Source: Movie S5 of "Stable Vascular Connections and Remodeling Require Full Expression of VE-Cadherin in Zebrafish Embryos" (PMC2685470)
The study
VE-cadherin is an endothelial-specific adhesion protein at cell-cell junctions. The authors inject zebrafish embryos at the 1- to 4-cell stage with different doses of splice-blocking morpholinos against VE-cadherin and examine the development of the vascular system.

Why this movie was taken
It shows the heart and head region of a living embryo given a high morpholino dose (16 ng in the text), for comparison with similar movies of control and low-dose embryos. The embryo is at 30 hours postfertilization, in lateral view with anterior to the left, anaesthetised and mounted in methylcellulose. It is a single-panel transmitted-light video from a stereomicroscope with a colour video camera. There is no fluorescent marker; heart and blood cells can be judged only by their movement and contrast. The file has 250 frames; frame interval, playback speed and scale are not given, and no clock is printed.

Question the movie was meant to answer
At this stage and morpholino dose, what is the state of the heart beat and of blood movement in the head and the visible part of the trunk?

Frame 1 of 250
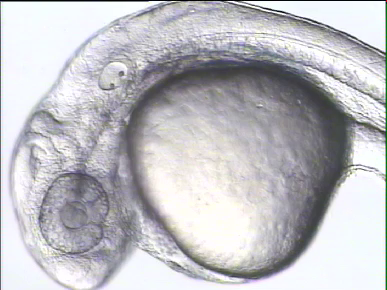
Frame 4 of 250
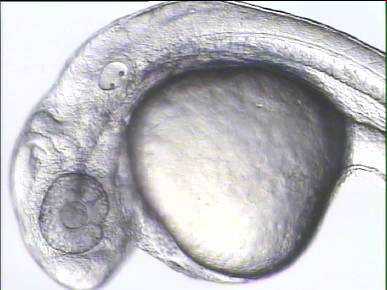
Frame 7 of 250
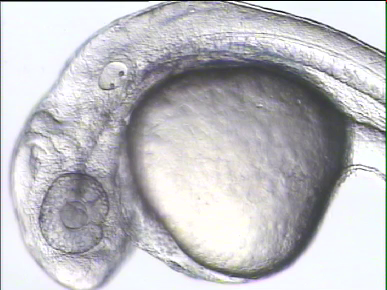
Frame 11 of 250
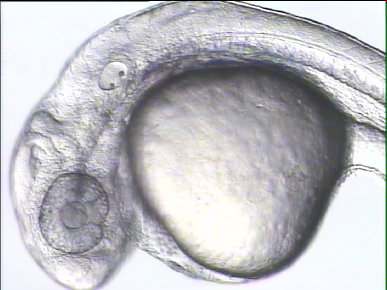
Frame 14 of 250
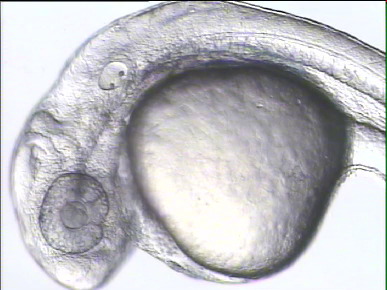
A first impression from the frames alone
The heart keeps a regular beat while no blood cells visibly circulate. By the notes' count the tube completes about 20 beats, each about 12.5 frames long, without slowing. No cell recognisably advances in the head, over the yolk or along the trunk. Pacemaker and myocardium therefore work without producing visible flow. This answers the movie's question and is the expected kind of result, so its value is as firm evidence more than as novelty. Open causes are unconnected or closed endothelial tubes, a poorly attached endocardium that pumps weakly, or too few cells in circulation.

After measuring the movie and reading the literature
Heart beats steadily but no blood visibly moves
In one 30-hour zebrafish embryo given a high dose of VE-cadherin morpholino, the heart beats regularly but no travelling blood cells can be detected in view, as the authors of the movie already stated.

What cannot be tested here comes first: why blood does not move. This movie has no tracer, no vessel marker and one embryo, so the cause rests on other embryos and other ages.

What is seen, in 1 of 1 severe-morphant heart movie, is a regular beat without detectable travelling blood cells. The heart moves with a period of 12.5 frames, about 20 times. Inner intervals average 12.58 frames, SD 0.21, without slowing; the control gives 15.03, SD 0.21, and the mild morphant 13.81, SD 0.41. Measured on the opposite wall phase, the morphant is a little less regular than control (SD 0.34 against 0.16).

To test for flow I stabilised the movies, removed what repeats with each beat and looked at what remained. In the control this outlines head vessels, yolk vein, trunk vessels and heart; the mild morphant shows fainter versions; the severe embryo shows almost nothing. Kymographs agree. Flow was found in 4 of 4 control or mild movies, and was absent in the 1 other severe movie, of the trunk.

Planted spots set the limit. A moving-spot filter recovers most spots of 7 to 10 grey levels at 1 pixel per frame, including in the heart, but is nearly blind at 0.25 and 4 pixels per frame. The residual map does respond at those speeds, with a small margin for rare fast cells. Very faint, very rare or creeping cells and plain plasma could be missed. A comparison of early and late frames for slow creep was uninformative, with more change in the severe movie than in the control.

The source paper says this outright in its text and in the Movie S5 legend, and concludes that the defect is not cardiac. Its figures support disconnection: dextran stays in the heart, the sinus venosus fails to form, and trunk sprouts touch and detach. The heart images are from 48 to 54 hours, however, and absence of flow itself narrows some vessels. Blood precursors look normal at 20 hours, so shortage of cells is unlikely. A 2010 study found the same failure to start circulation (88% with a splice morpholino, 9% of controls) but blamed a separated endocardium, with peripheral vessels apparently normal. I favour disconnection (about 60%, inferred) over weak pumping (about 30%).

The first reader's conclusion about working pacemaker and myocardium holds for rhythm and wall motion, not for pumping strength. The finding is real and already published; only beat statistics and a detection limit are added.

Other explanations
1. Weak pumping from a leaky or detached endocardium. For: PMC2808391, greater endocardium-myocardium separation at 32 hpf, ten fish per group, and apparently normal peripheral vessels. Against: dextran retained in the heart in Fig. 4H suggests a block, though a heart that pumps weakly could also retain dye. About 30%; may act together with the block.
2. Too few blood cells. For: fewer circulating cells in the mild trunk (S4 legend). Against: Fig. S3 G-J, gata1 and scl1 similar to control at 20 hpf with 8 ng; cells accumulate in the trunk (S6 legend) and blood island (Fig. S1B); normal red-cell mass in PMC2808391. About 3%.
3. Flow missed by the imaging. For: moving-spot filter blind at 0.25 and 4 px/frame; faint cells and plasma undetectable. Against: residual-SD map responds at those speeds; control and mild movies at the same image size show flow. About 4% for ordinary cell circulation.
4. Delay or morpholino toxicity as sole cause. For: one embryo, near the onset of circulation. Against: normal morphology at 30 hpf and lack of circulation persisting at 48 hpf, murine VE-cadherin partly rescues at low dose (77% to 40% with phenotype), and effects persist in p53-deficient embryos. About 3%.

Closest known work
Nearest is the source, PMC2685470 (opened): same finding, same movie. Left as new: only beat-interval statistics and a detection limit, no new biology. PMC2808391 (opened): at 32 hpf 60% (translation) and 88% (splice morpholino) fail to start circulation versus 9% of controls; same failure of circulation, but blamed on the endocardium with apparently normal peripheral vessels. PMC5680264 (opened in passages): cdh5 ubs8 mutants show cardiovascular defects by 2 dpf, rescued by a VE-cadherin transgene; no 30 hpf beat measurement in the passages read.

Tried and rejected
Band-pass beat picking: edge transient, replaced in a check. Raw aperiodic SD in S5 and S6 trunk looked like motion but lay on body edges and mostly vanished after stabilisation. Speckles at beat frequency over the yolk: read as mechanical pull, since no track in the yolk kymograph. Early-versus-late comparison for slow creep: S5 residual (SD 1.97, 428 large pixels) exceeded the control's (1.14, 3) and so does not support stillness, but S3 was larger still (2.86, 2029) and drift and lighting dominate; uninformative. Moving-spot filter alone: rejected as sufficient because of its narrow speed range. Hand-placed S3 trunk line showed no clear tracks although flow is reported there, so single lines are not sufficient. Faster beat: unusable at n = 1.

